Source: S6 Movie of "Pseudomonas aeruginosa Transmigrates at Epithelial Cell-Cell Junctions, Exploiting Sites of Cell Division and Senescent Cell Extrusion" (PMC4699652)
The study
The authors grow confluent monolayers of MDCK cells, a polarized epithelial line, add fluorescent P. aeruginosa to the medium, and use live microscopy to follow the bacteria and the host cells during infection.

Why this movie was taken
It looks at the host actin cytoskeleton and the bacteria together at the underside of the monolayer. MDCK cells were transiently transfected with Lifeact-GFP, which labels actin fibers; not all cells in the layer express it. The bacteria are wild-type strain CHA expressing mCherry, with working pili, flagellum and type 3 secretion system. Imaging is by TIRF with a 60x objective, so only the basal compartment, close to the coverglass, is seen. Three panels show the same field: left, actin (grey); middle, bacteria (grey); right, merge (actin green, bacteria red). There are 20 frames; the printed clock runs from 00:00 to 01:35, most likely hours:minutes, or about 5 min per frame. Clock zero relative to infection is not stated. No scale bar is visible.

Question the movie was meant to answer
How do the actin fibers at the base of the cells and the positions of the bacteria change over time, and are the two related?

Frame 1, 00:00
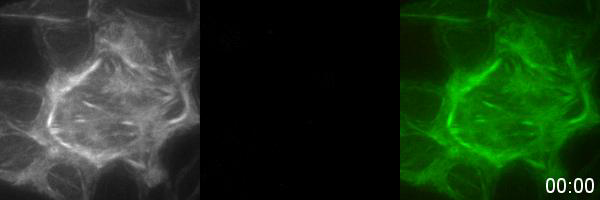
The MDCK cells form a polarized sheet: tight and adherens junctions seal their sides, and their basal faces grip the substrate through adhesions linked to actin. At the base, myosin II normally pulls on actin bundles anchored at focal adhesions, and Rho-family GTPases control their assembly. Wild-type *P. aeruginosa* added to the medium meets the apical side first and must cross or get past the junctions to reach the base. From other work, the type 3 toxins ExoS and ExoT carry GAP domains that switch off RhoA, Rac1 and Cdc42 [PMC6145893], and CHA's type 3 secretion system makes cultured endothelial cells retract [PMC3953407]. The experiment asks whether basal actin changes where and when bacteria arrive.

For now, basal actin looks intact. The central Lifeact-positive area, described here as one cell although no internal border can be made out, holds thick, nearly continuous bundles along its margin, with short stress-fiber-like bundles and a finer meshwork inside, consistent with spread, tensioned, adherent epithelium. Surrounding cells show fainter fibers; the darkest areas are probably cells expressing little or no Lifeact rather than gaps in the layer.

The mCherry channel shows no clear bacteria, so none are evident at the base. TIRF reaches only about 100–200 nm above the glass, so bacteria could already be on the apical surface or between cells higher up.

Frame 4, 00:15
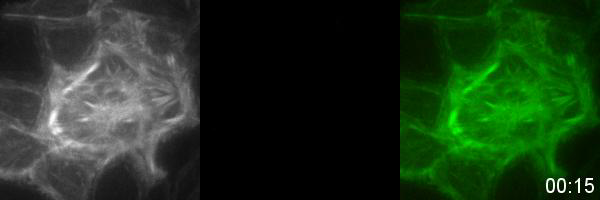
The central MDCK cell is remodeling its basal actin while staying attached. Its lower marginal bundle gradually loses its sharp edge and becomes a diffuse band, while actin at the left corner condenses into a brighter, thicker bundle. From 00:10 a denser meshwork fills the middle of the base. Several short bundles hold their positions throughout, as expected if focal adhesions anchor them, although one dims by 00:15. The actin-rich patch beyond the cell's upper edge also thins, and protrusions along the lower border with the neighboring cells change shape.

Actin is therefore being redistributed rather than lost, probably through filament turnover and local shifts in myosin tension within a living sheet. Because mCherry still shows no clear bacteria at the base, these changes do not need bacterial contact there. Early effects of toxins injected from the apical side cannot be excluded, but there is no general loss of bundles to suggest them. This interval gives a useful measure of the cell's restlessness before bacteria appear at its base.

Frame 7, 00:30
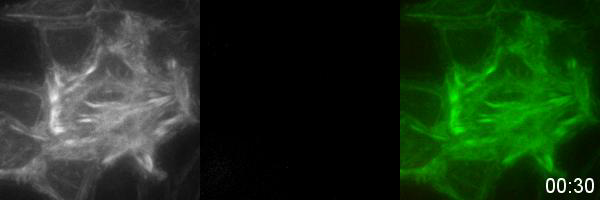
The MDCK cell is gathering its basal actin into straighter, longer bundles, so it is still building contractile structure rather than losing it. At the left margin, the bright actin at the corner extends upward by 00:20 and becomes a near-straight stack of bundles by 00:25. The oblique bundle next to it thins and frays. Beneath the cell center, a short bundle lengthens from 00:20, and by 00:30 fibers run from it almost to the opposite margin. The meshwork around them opens into darker gaps, as if its filaments were being drawn into bundles.

Alignment like this usually reflects Rho-driven myosin II tension between adhesions, so it argues against widespread Rho inactivation by ExoS or ExoT here, though myosin and toxins are not imaged.

At 00:30 the mCherry channel gains very faint specks toward the lower-left neighbors. They could be noise or light from bacteria above the TIRF layer; no distinct rods are at the base, and the remodeling began before the specks appeared.

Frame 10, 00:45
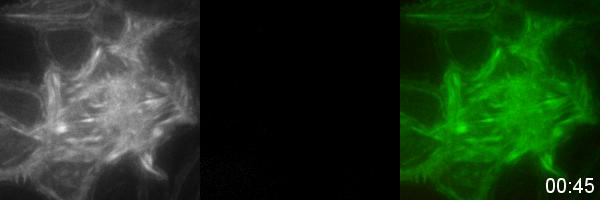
The MDCK cell reverses course: the long basal fibers it had just drawn together give way to dense, diffuse meshwork. By 00:35 an actin-rich patch forms beneath the cell center, blurring the fibers that crossed it. By 00:40 the meshwork has spread, with a separate patch near the upper-left bundle, and by 00:45 it fills much of the former gap. The central bundle shortens, and the left marginal stack dims and splays into thinner strands, leaving one bright focus at its lower end, probably an adhesion anchor. Nearby short bundles persist, so the cell stays attached.

The aligned fibers were therefore a passing state, weakening their value as evidence against toxin action. The new meshwork probably reflects a local burst of cortical actin assembly with falling tension along some bundles, though the basal membrane moving closer to the glass could also brighten it. The mCherry channel still shows only noise-like specks, so no basal bacterium explains the change; toxin injected apically remains possible.

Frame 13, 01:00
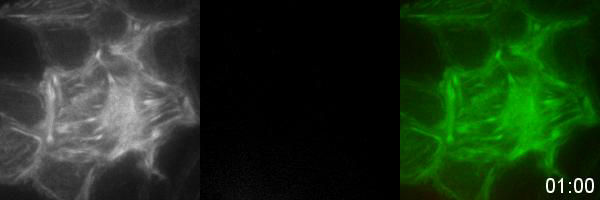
The MDCK cell is sorting its basal actin into separate domains again, so the spread of meshwork by 00:45 was another passing state. The meshwork draws in to a dense band across the middle of the Lifeact-positive area, with a spike of bundled actin at its upper tip from 00:50 and a sharper, fairly straight left edge by 01:00. Such an edge could be an actin domain inside one cell, or the border between two adjoining Lifeact-positive cells. Darker gaps reopen beside it, crossed by short bundles that persist. The left marginal stack tightens into a straight bundle and extends downward by 00:55, while the upper oblique bundle dims.

Probably myosin tension is recovering along selected bundles while a cortical network persists between them. The bright focus beside the marginal bundle softens but holds its place, still about a third brighter than its surroundings at 01:00, so an adhesion-linked cluster remains possible.

The mCherry channel gains only a faint, fluctuating haze in its lower part, possibly light from bacteria above the basal layer or noise. With no distinct rods, basal contact still cannot explain the remodeling.

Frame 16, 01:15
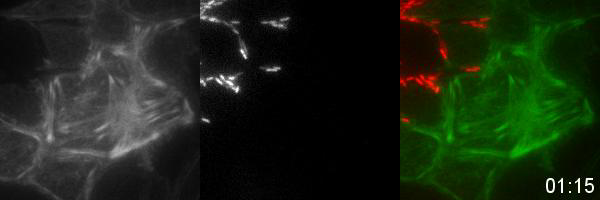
Bacteria have reached the base of the layer and are spreading sideways as files of rods. None are distinct at 01:05. By 01:10 files enter from the left along the borders of the dark far upper-left neighbor, and by 01:15 one curves around its side, while a few rods have moved ahead to the central cell's upper-left margin. End-to-end rods moving along borders suggest twitching with pili from one or more crossing sites outside the field, probably in the narrow space where cells meet. The faint haze noted in the lower part was not their precursor, since they arrive elsewhere.

The MDCK response is strongest beside the bacteria. From 01:05 to 01:10 Lifeact falls by about a third within a rod length of the files but only about 4% in the distant part of the field. By 01:15 actin along the invaded borders is much fainter and the central cell's nearby margin frays, consistent with injected ExoS and ExoT or with bacteria prying membrane off the glass. The central cell dims but keeps its left bundle and tightens its lower margin into a straight cable.

A weaker, field-wide fade began by 01:05, before any rod was distinct, and reaches about 15% per 5 min far from rods by 01:15. Lifeact held steady over the first hour, so ordinary bleaching explains little of this; a small optical shift or bacteria just outside view could contribute.

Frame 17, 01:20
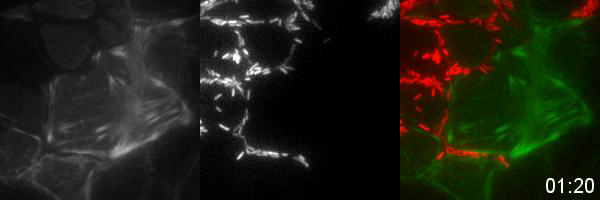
Bacteria are pouring through the basal spaces between MDCK cells, and the actin loss is following them. From the upper-left foothold, rods now line the central cell's left margin and extend along its lower-left border in a file, roughly 15 rod lengths within 5 min. That is far too fast for division, and fits twitching along borders plus continued arrival from outside. A separate cluster near the upper-right edge suggests more than one way in.

The main change is in the central Lifeact-positive area. Its left half drops almost evenly to a little over a third of its 01:00 brightness and loses most of its finer actin, although no rods lie beneath it; the left bundle thins and a dark slit opens along the lower border where the file runs. The right half, far from rods, keeps its fibers and more than half its signal. Contact at the border is therefore enough to accompany actin loss under a whole flank of the area before bacteria get underneath.

The attached underside probably confines rods to the borders. Some scattered rods do lie beneath the left neighbor, suggesting its attachment is loosening, and the small neighbor bordering the central area at its upper left has a compact outline with dark surrounding gaps, as if retracting. This pattern fits local Rho inactivation by injected ExoS/ExoT, with mechanical wedging possible at the margins; bleaching would not spare one side.

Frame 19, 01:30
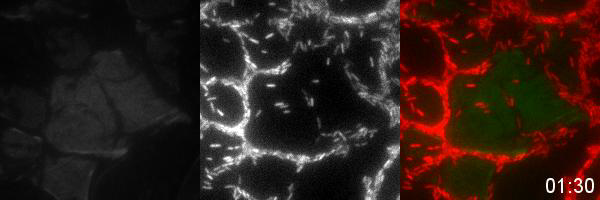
The MDCK bases lose their organized actin as *P. aeruginosa* spreads around and then beneath them. By 01:25 the central area's bundles have mostly given way to smooth, diffuse Lifeact signal, while stress fibers survive at its right tip, where rods are still sparse. By 01:30 bacteria line that side too, and only fiber remnants persist. This order, and the loss of fiber texture rather than brightness alone, argues against bleaching and fits Rho-family inactivation by injected ExoS/ExoT, though toxins are not imaged. A residual cable on the heavily lined lower margin shows that contact does not erase actin instantly.

A dark cleft splits the central area from 01:25, already holding a faint end-to-end file of rods. It runs close to the left edge of the dense actin band seen at 01:00, so it is probably the border between two adjoining Lifeact-positive cells, although a groove lifted in one cell's base could look similar. Elsewhere, bacterial files thicken into multi-rod bands around neighbors with rounded margins, suggesting retraction. Scattered rods appear beneath the left half by 01:25, after its actin had faded, while almost none lie beneath the already smooth right half. Actin therefore goes first and entry follows, probably because adhesion is weakening.

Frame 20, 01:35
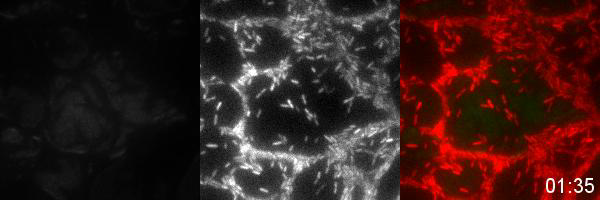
The MDCK bases are now collapsing away from the substrate, and *P. aeruginosa* is filling the space they give up. The lower-right neighbor, whose underside was largely free of rods at 01:30, is overrun within 5 min, leaving only small clear islands. This is too fast for division, so bacteria must be moving in from the crowded borders. More rods also lie beneath the central pair, although much of that underside still excludes them.

Lifeact drops to faint, curved outlines, and the right-hand cell of the pair fades most, consistent with rounding and retraction. Because rods at the glass stay sharp, focus loss is unlikely; the dimming probably combines actin disassembly with basal membrane leaving the TIRF layer.

Across the movie, actin remodeled reversibly without basal bacteria, then disappeared progressively after they arrived. That order fits ExoS/ExoT action, with detachment opening further space for spread, but without a toxin mutant or uninvaded cells for comparison, the cause remains unproven.

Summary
MDCK cells hold themselves to the substrate with adhesions and contractile actin bundles, and their attached undersides leave little room for bacteria. From 00:00 to 01:00, with no distinct rods at the base, the central Lifeact-positive area (probably two adjoining cells) remodeled reversibly at nearly constant overall brightness. Bundles aligned by 00:30, meshwork spread by 00:45, and bundles and meshwork separated again by 01:00.

*P. aeruginosa* reached the imaged base by 01:10, entering from outside the field in files of rods along cell borders. By 01:20 they lined the central area's left and lower-left margins; actin in its still rod-free left half had fallen to a little over a third, while fibers farther right survived. Rods lay beneath the left half from 01:25. By 01:30 bacteria had nearly surrounded the area and only fiber remnants persisted. By 01:35 rods crowded the borders, others lay beneath cells, and Lifeact was reduced to faint outlines.

Known ExoS/ExoT activity could disable Rho-family GTPases [PMC6145893], weaken adhesion and open space for further spread. Twitching probably helps the advance. Neither toxins nor adhesions were imaged here, but a companion movie of the same study shows vinculin-labeled focal contacts vanishing first on the invaded side of a cell, and almost entirely before rods spread beneath it.

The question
The movie answers this partly. It clearly shows a relation in time and place: basal actin stays organized, though restless, through 01:00, then is lost within about 25 minutes of bacterial arrival. When the first files appear, Lifeact within a rod length of them falls by about a third in 5 min, against a few percent far away. At 01:20 the loss is greatest on the invaded left side, while fibers persist on the bacteria-free right. By 01:30 bacteria reach that side and its fibers mostly go too; 01:35 shows near-complete loss.

Cause is not established. Toxin action, mechanical wedging and detachment from the TIRF layer could all contribute. Bleaching is an unlikely main cause, since Lifeact did not fade over the first hour and the later loss follows the bacteria; however, a dimming of about a tenth across the field by 01:05, before any rod, is unexplained. One field, patchy Lifeact expression and no toxin mutant or uninfected control limit the conclusion.

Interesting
1. Bacteria line borders before appearing beneath many cells, and actin fades before they do so. Attached undersides may confine them until adhesion weakens. The pattern is clear and the vinculin movie shows the same order, so the mechanism is fairly likely. Image actin, a focal-adhesion marker and bacteria together, and compare pilus and ExoS/ExoT mutants. In the companion tracking movie, bacteria without a flagellum still advance under the layer, so the flagellum is not essential for this movement.

2. At 01:20 the left half of the central area has lost actin almost evenly while still rod-free, and the loss tapers off to the right of the later cleft. Border contact may therefore be enough to affect a whole cell, with two cells succumbing in turn; a gradient within one cell is also possible, since focal contacts in the vinculin movie vanish from one side first. Confidence is moderate because lifting also dims Lifeact. Add membrane and Rho-activity reporters, with a toxin-secretion mutant.

3. Before any basal rods appear, actin alternates between bundles and meshwork over roughly 15–30 minutes. This may be ordinary myosin-driven fluctuation or an early response to apical bacteria. The changes are clear; their cause is not. Compare uninfected monolayers, image the apical side simultaneously, and inhibit ROCK or myosin II.

